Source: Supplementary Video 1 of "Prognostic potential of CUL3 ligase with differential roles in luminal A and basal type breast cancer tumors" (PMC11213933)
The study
The authors combine tumour databases, patient tissue and cultured cells, changing CUL3 levels and damaging DNA with a drug (neocarzinostatin) or ionizing radiation (IR), to ask what CUL3 does in tumour cells.

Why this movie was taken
It follows live U2OS-shCUL3 cells, a human osteosarcoma line in which doxycycline (DOX, 1 µg/ml) switches on a short hairpin RNA against CUL3. Two panels side by side: burned-in labels read "-DOX +8Gy IR" (left) and "+DOX +8Gy IR" (right). The supplementary legend disagrees: it says both panels had DOX, with no irradiation on the left and 8 Gy on the right. By the Methods, DOX was added 24 h before gamma irradiation and again 3 days later. Greyscale images without fluorescent marker, IncuCyte S3; about 18 distinct images. The printed clock runs from 0 to 5 days (the legend says 6); its zero relative to irradiation is not stated. Scale bar 400 µm; each field 1.75 x 1.29 mm.

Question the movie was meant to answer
How do cell number and appearance change over days in each panel, and do the two panels differ?

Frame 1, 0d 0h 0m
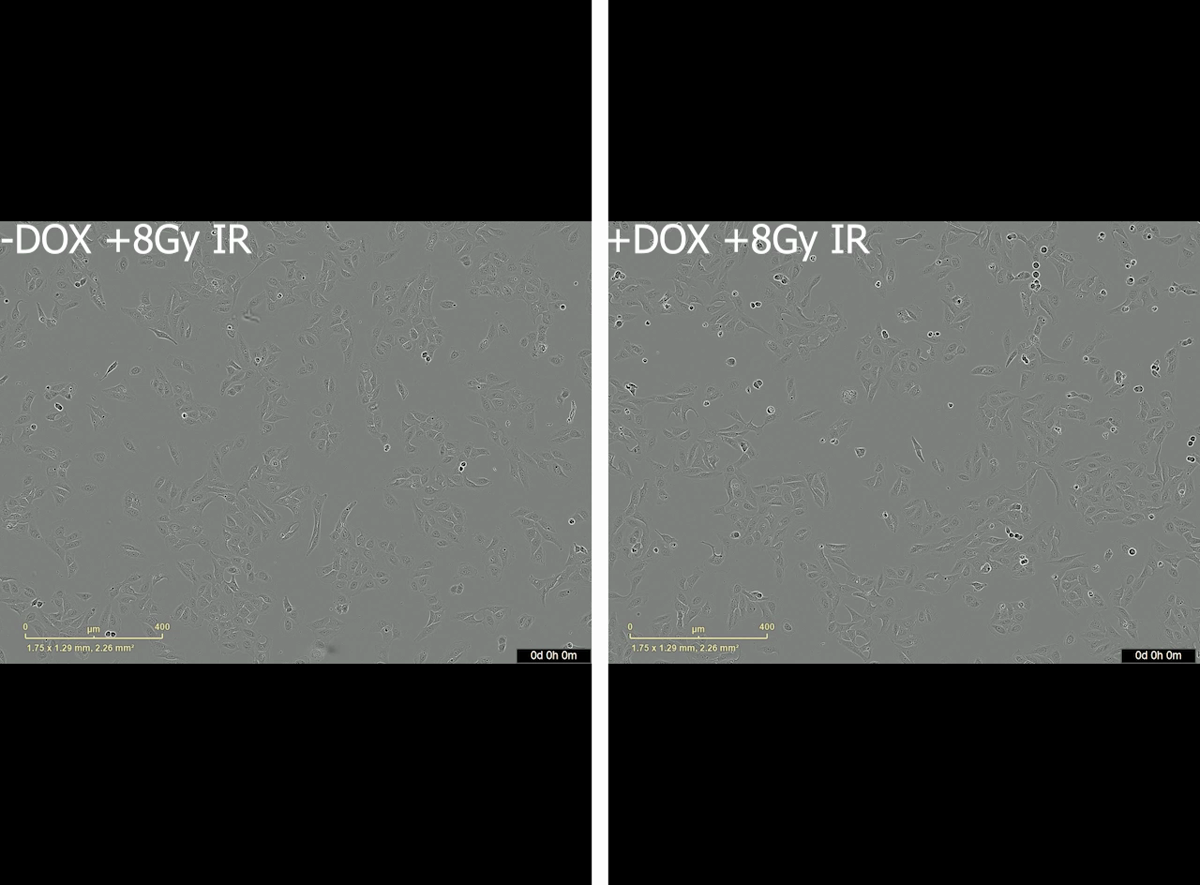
These are U2OS osteosarcoma cells, an adherent line known to keep functional p53, carrying a doxycycline-switched hairpin against CUL3. CUL3 is the scaffold of a ubiquitin ligase: BTB-domain adaptors bind one end and bring substrates, while RBX1 at the other recruits the ubiquitin-loaded E2. In other work its targets include NRF2, through KEAP1, and regulators of mitosis. An 8 Gy dose typically makes a few hundred double-strand breaks per cell, triggering ATM/ATR checkpoints; cells may then repair and resume cycling, enlarge in lasting arrest, or die, often after a failed mitosis. The movie asks whether losing CUL3 shifts that balance, if the burned-in labels hold; by the legend, it would instead compare irradiated with unirradiated CUL3-depleted cells.

At clock zero, both populations are subconfluent, with flat, spindle-shaped or polygonal cells well spread and bare substrate between them, so there is room to grow. Cells are still of ordinary size, without widespread enlargement. The panel labelled +DOX already holds more rounded, refractile cells, some paired. Pairs could be finishing division, but dying or loosely attached cells look similar in unlabelled images. This starting difference may reflect earlier CUL3 loss or simply plating and handling, so later differences must be judged against it.

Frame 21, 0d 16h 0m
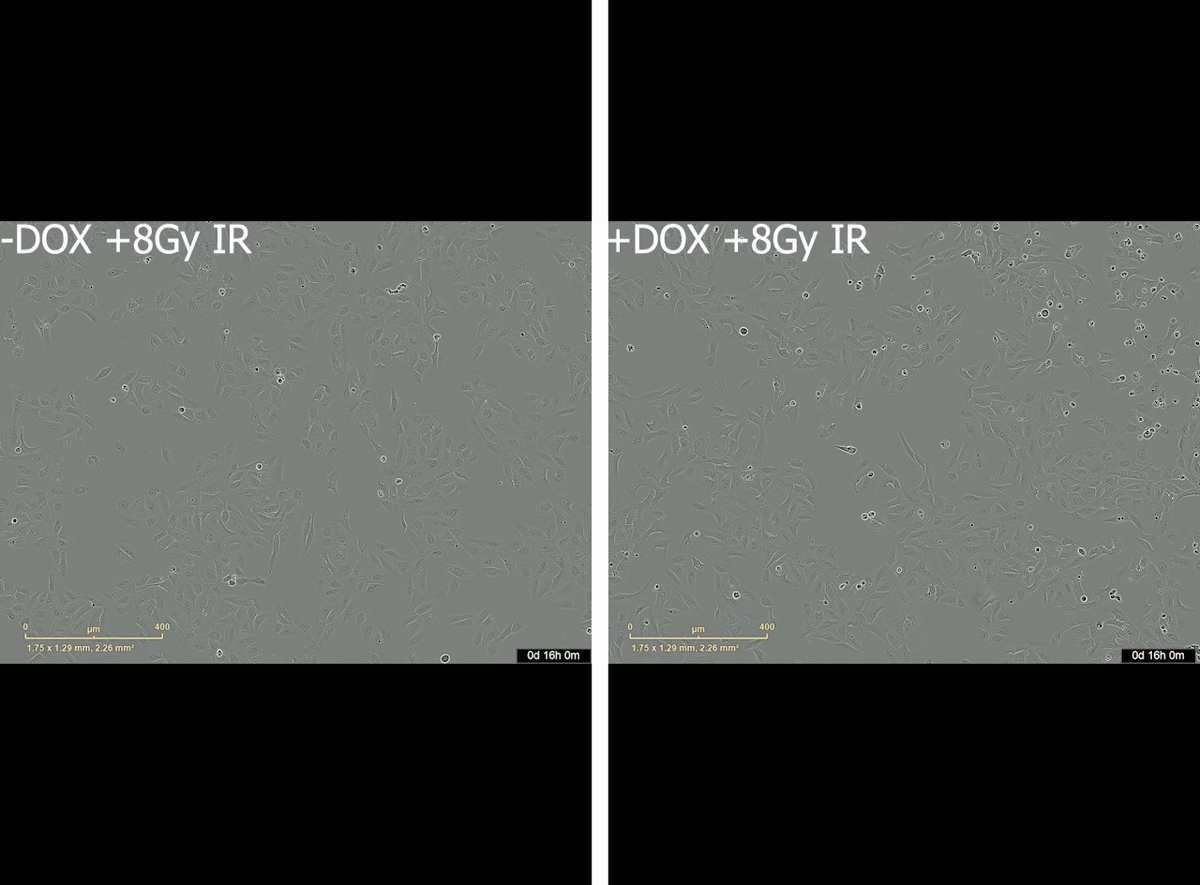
Both populations stay attached and keep spreading over these 16 hours, so bare substrate falls from about 43% to 34% of the field in the panel labelled -DOX and from about 39% to 28% in the +DOX panel. No loss of attached cells is visible yet, and cells look flatter rather than clearly enlarged, so any damage response is still mostly hidden inside them.

The rounded cells differ between panels. Most of the early large, refractile ones, including pairs, are gone by 8 h in both, probably because they finished dividing or flattened, though some may have detached. Few replace them in the -DOX panel, as expected if ATM/ATR signalling is holding damaged cells in G2 by keeping CDK1 inactive; this fits an irradiated population, but only weakly. In the +DOX panel, small rounded bodies become more numerous again by 16 h, about 90 against about 30 in the other panel. They are densest toward the side where they already lay at 0 h and 8 h, so local cell state or plating explains the crowding better than drift.

Many are small and single, which suggests dying or weakly attached cells more than synchronous mitosis. CUL3 loss may be weakening survival or checkpoint control, but images 8 h apart miss whole mitoses, and this panel started with more rounded cells.

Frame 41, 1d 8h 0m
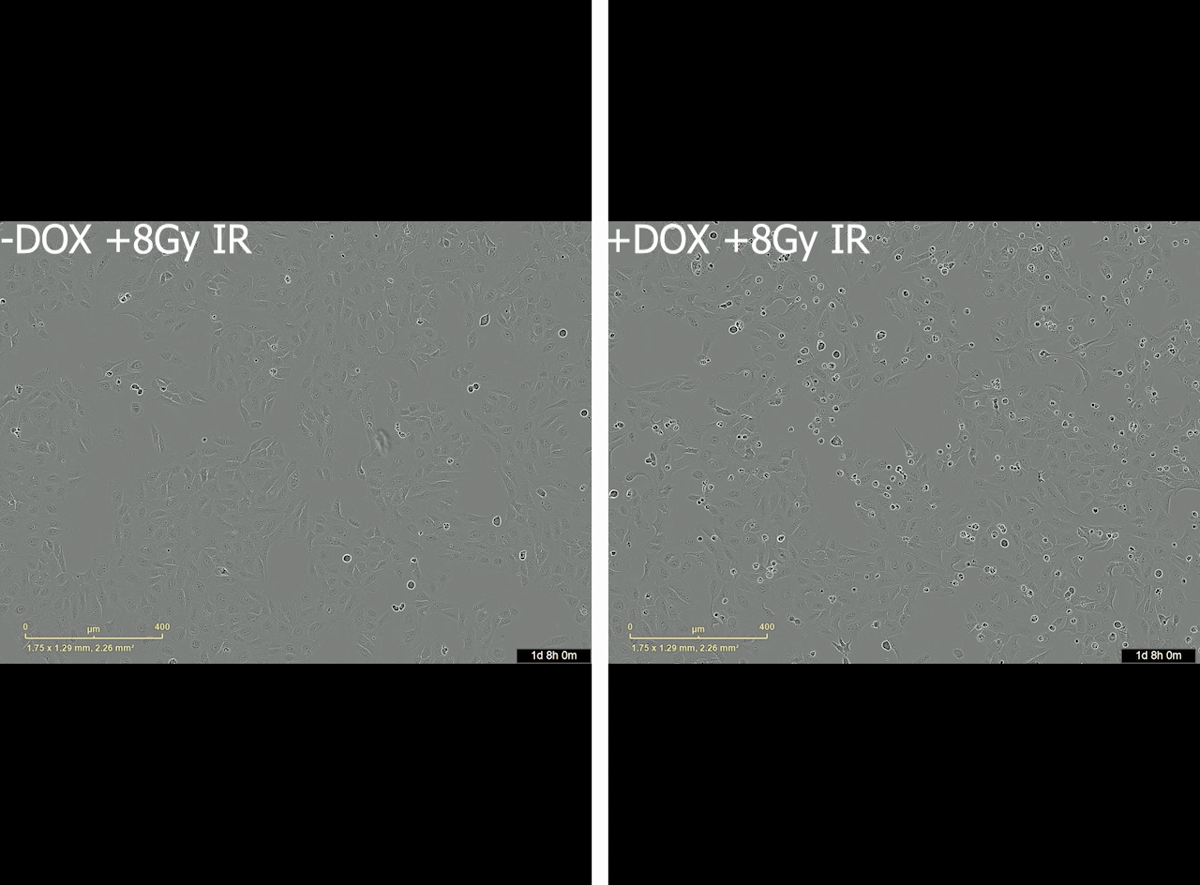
The population labelled +DOX now produces many more rounded cells, while the one labelled -DOX stays mostly flat. The rise is late: rounded cells change little up to about 24 h, then roughly double by 32 h and spread across the field. They lie among the attached cells and along the edge of a bare patch, but hardly any lie inside it, so many probably rounded up in place or still cling to neighbours.

Most are small and single, which favours dying or weakly attached cells, though some larger or paired ones could be in mitosis. In other work, CUL3 with KLHL21 or KLHL9–KLHL13 moves Aurora B off anaphase chromosomes (PMC4350427), and CUL3–KLHL22 ubiquitinates PLK1 (PMC11074293), so cells lacking CUL3 that leave G2 with damage might stall or fail in mitosis. CUL3 loss alone could also do this. Attached cells meanwhile keep closing bare substrate in both panels, so net loss is unproven.

In the -DOX panel, several large round cells and pairs appear at 24–32 h, suggesting that some cells still enter mitosis, perhaps as a G2 delay ends.

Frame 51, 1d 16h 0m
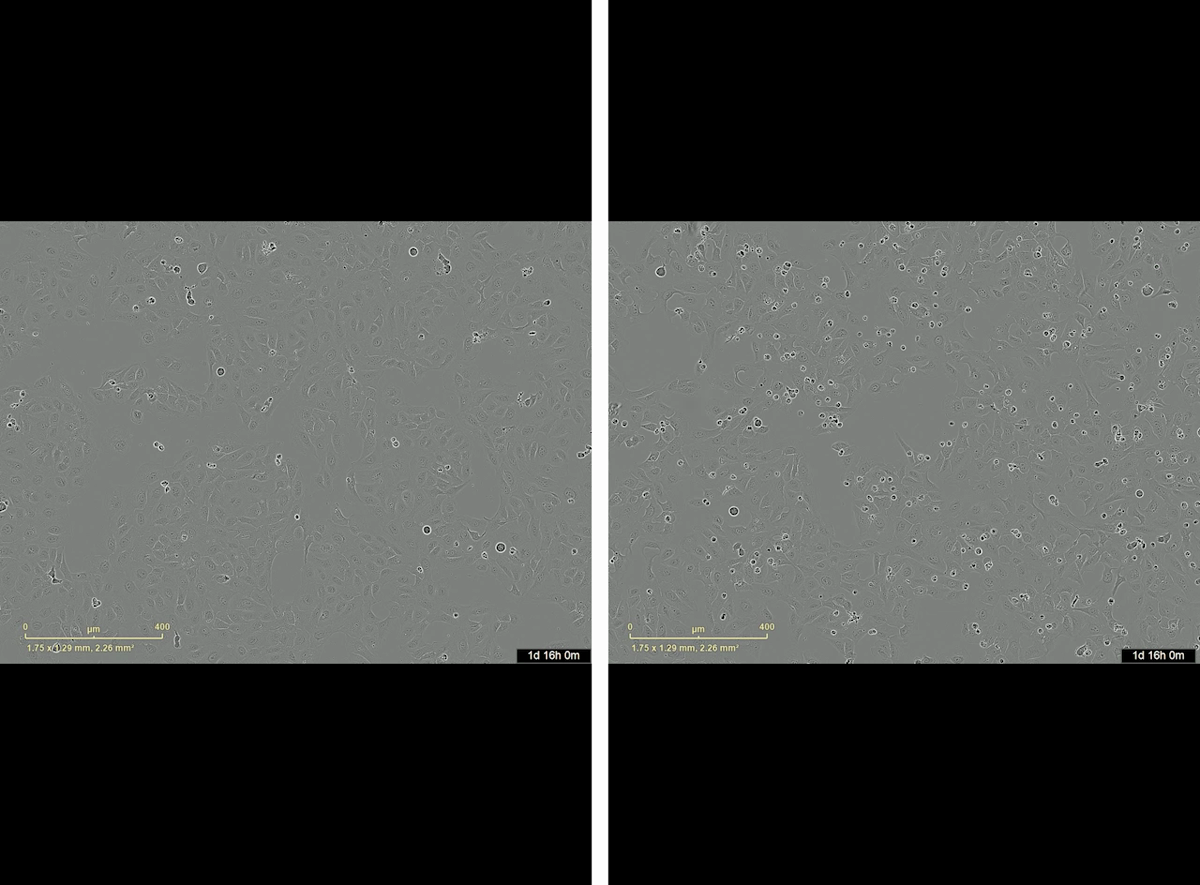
Cells in the panel labelled -DOX now begin to break down as well, while rounding in the +DOX panel levels off at a high number. Among the flat -DOX cells, more clumped, knobbly bodies have appeared, some like clusters of small beads. These look like blebbing, apoptotic cells, although no death marker confirms it. A delay of this kind is common after irradiation in other lines, when cells leave G2 arrest with unrepaired DNA and die during or after mitosis. It narrows the contrast between panels without erasing it.

In the +DOX panel, small rounded cells stay numerous among attached cells and beside the bare patch, some now beaded too. U2OS mitosis normally lasts about an hour, so mostly dying or loosely held cells remain the better reading, though individuals cannot be followed across 8 h.

Each panel also holds a few large, smooth round cells about 30 µm across, probably mitotic and perhaps enlarged by a long G2. Most cells remain flat, with no obvious net loss.

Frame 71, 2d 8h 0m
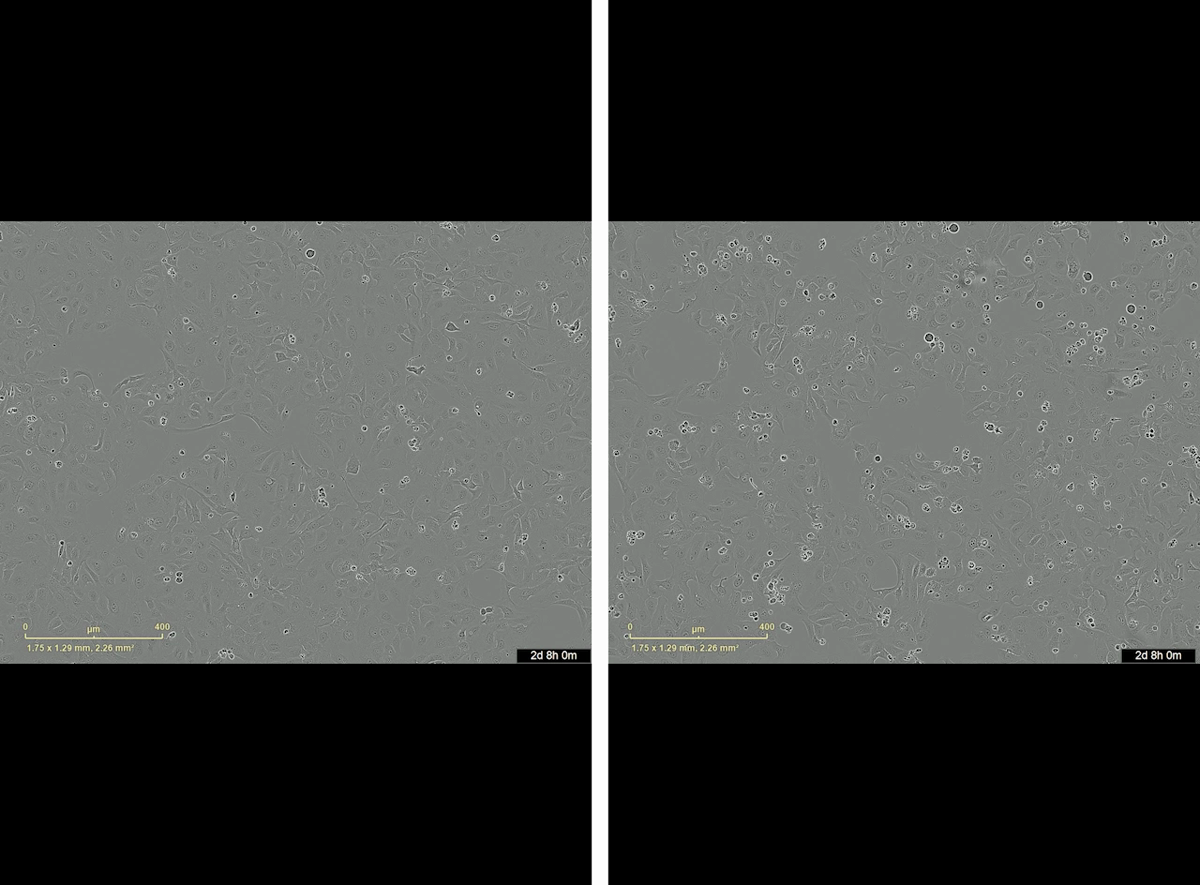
The attached cells are still spreading in both panels, even as some break down. In the panel labelled -DOX the bare substrate nearly closes, falling from about 16% of the field at 40 h to about 6% at 56 h. Its cells now look broad, with widely spaced, distinct nuclei, so enlargement probably contributes as well as any division. Other p53-competent lines flatten and enlarge in this way when irradiation arrests them (PMC5535951), which would fit a lasting arrest here. Small rounded and beaded bodies rise modestly there between 48 and 56 h, as expected of delayed death after irradiation.

In the +DOX panel, small single spheres fall by about a quarter between 48 and 56 h, while more of the remaining material forms beaded clusters. The total of rounded material barely drops, so this looks mainly like a change of form: dying cells fragmenting and sticking together, with some coming loose as blurred clumps above the focal plane. Some cells may also have flattened again, and a medium change could have rinsed others away. The central bare patch shrinks slightly, so living neighbours still move or spread into it.

Single rounded cells therefore differ less between the panels than before, but this does not show that the death rates have converged.

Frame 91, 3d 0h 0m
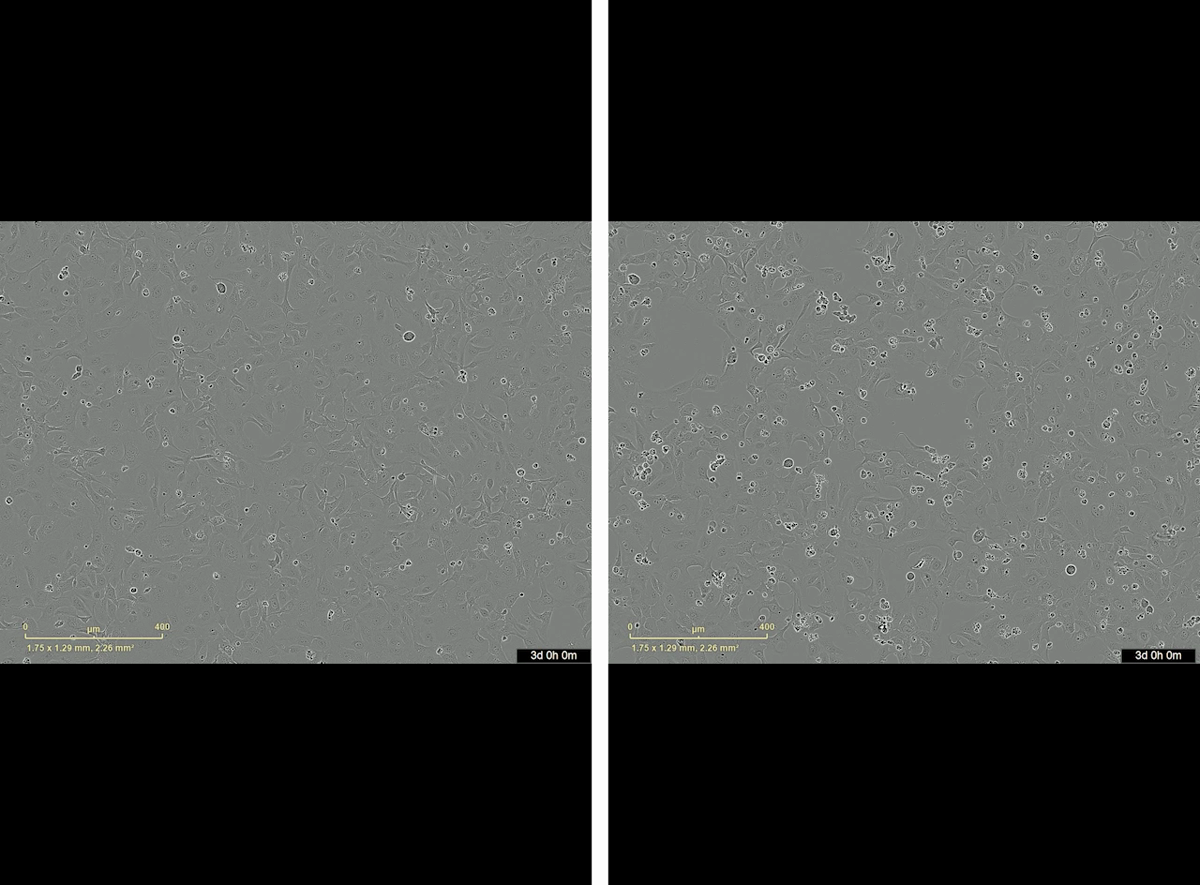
Cells in the panel labelled +DOX are rounding up and breaking down in greater numbers again. Single rounded and beaded bodies increase by 64 h and rise further by 72 h, with more of them in irregular clusters. Blurred clumps seen at 64 h are gone from those places at 72 h, as expected if dead cells detach and drift.

A second wave fits cells failing at successive divisions, or continuing loss of survival control. A few large, smooth round cells may still be in mitosis. Yet the attached cells are still gaining ground: the large bare patches stay open, but the central one contracts by roughly a fifth since 56 h and smaller gaps close, leaving about 7% of the field bare. Survivors are therefore spreading or enlarging faster than the layer loses cover, so rounding has not yet become visible net loss.

The -DOX population now covers nearly its whole field, with broad, flat cells and some very large nuclei. That suggests enlargement in arrest more than dense proliferation. Its small rounded bodies also increase, more slowly and from a lower level. If the labels hold, CUL3-depleted cells are dying more after irradiation; without an unirradiated +DOX control, depletion alone could explain this.

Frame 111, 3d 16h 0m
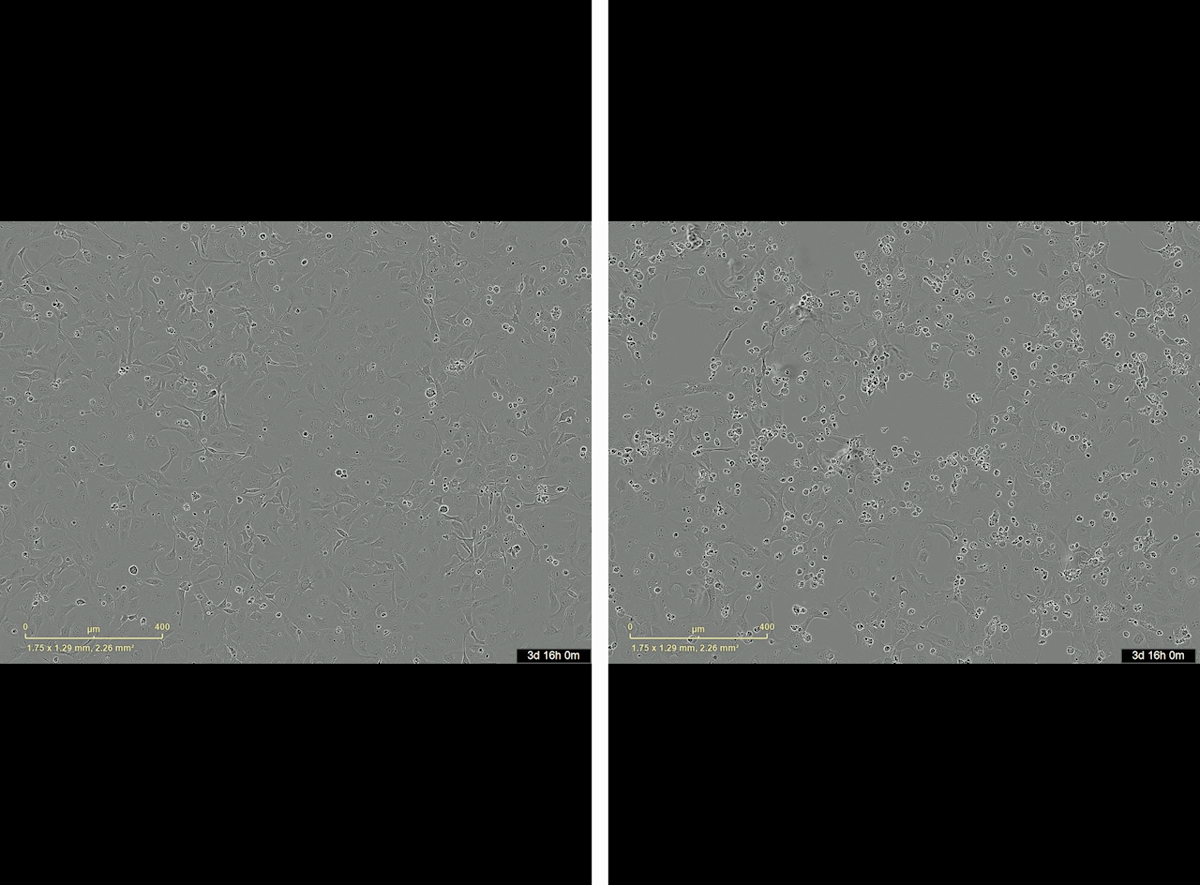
The population labelled +DOX goes through a second sharp burst of rounding, and its loosened cells then clump together. Small rounded cells rise by nearly half between 72 and 80 h, mostly as singles and small groups throughout the field. By 88 h they are still abundant but more often clustered, with blurred clumps lifted above the layer, as expected if dying cells lose adhesion and stick to one another and to debris.

This strengthens the case for continuing death, perhaps as damaged cells fail later divisions. DOX was re-added three days into the protocol; because the clock's zero is not stated, that could fall before or near this burst, so renewed knockdown or handling might contribute. Settling debris alone fits poorly, because the central bare patch stays nearly empty while rounded cells crowd its margins.

The attached layer reaches a turning point here. Gaps are still closing at 80 h, when only about 5% of the field is bare, but by 88 h the central patch is widening slightly and bare area has risen to about 8%. Spreading by survivors no longer makes up for lost or retracting cells.

The -DOX layer stays continuous. Its small rounded bodies increase by 80 h and then hold, so the gap between panels widens.

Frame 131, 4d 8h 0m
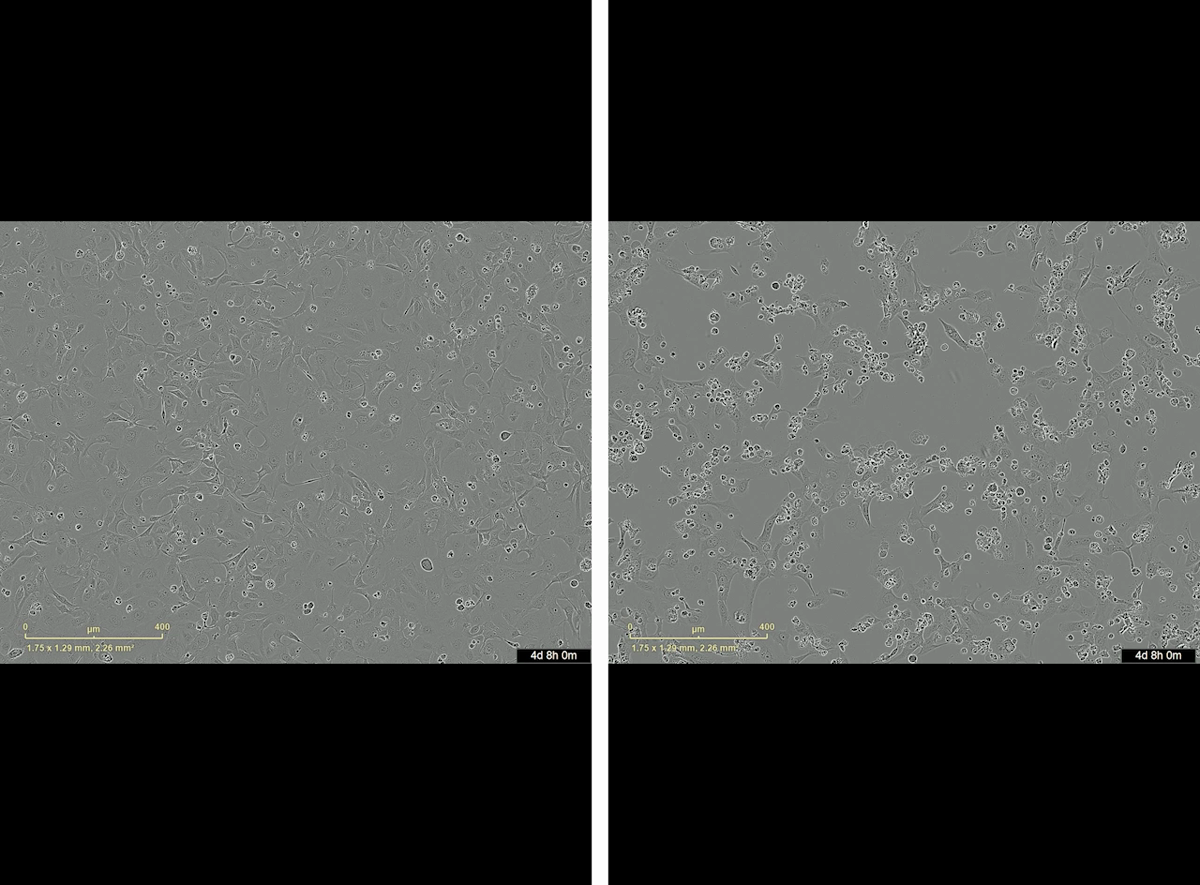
The population labelled +DOX is now plainly losing its attached layer, not just shedding rounded cells. Bare area rises from about 8% of the field at 88 h to 11% at 96 h and about 22% at 104 h. New gaps open first among the remaining cells; after 96 h the central patch also doubles in size. Many survivors there are narrow or branched, with thin trailing processes, as expected when cells lose adhesions and pull in, or stretch out as neighbours disappear. Focus shifts slightly, but cell edges are sharper, so missing flat cells are unlikely to be merely out of focus.

Rounded cells gather into dense beaded strings and clumps along the gap margins, so rounded material reaches its highest level yet at 104 h. Large blurred clumps seen at 96 h are gone by then, consistent with dead material floating off. Death or detachment now probably outpaces division.

The -DOX layer still covers nearly all of its field. Its small rounded cells change little up to 96 h, then rise clearly by 104 h, and a few large round or oval cells could be delayed mitoses or dying giant cells. Its own breakdown is therefore gathering pace without yet opening gaps. Depletion alone remains a possible cause of the difference.

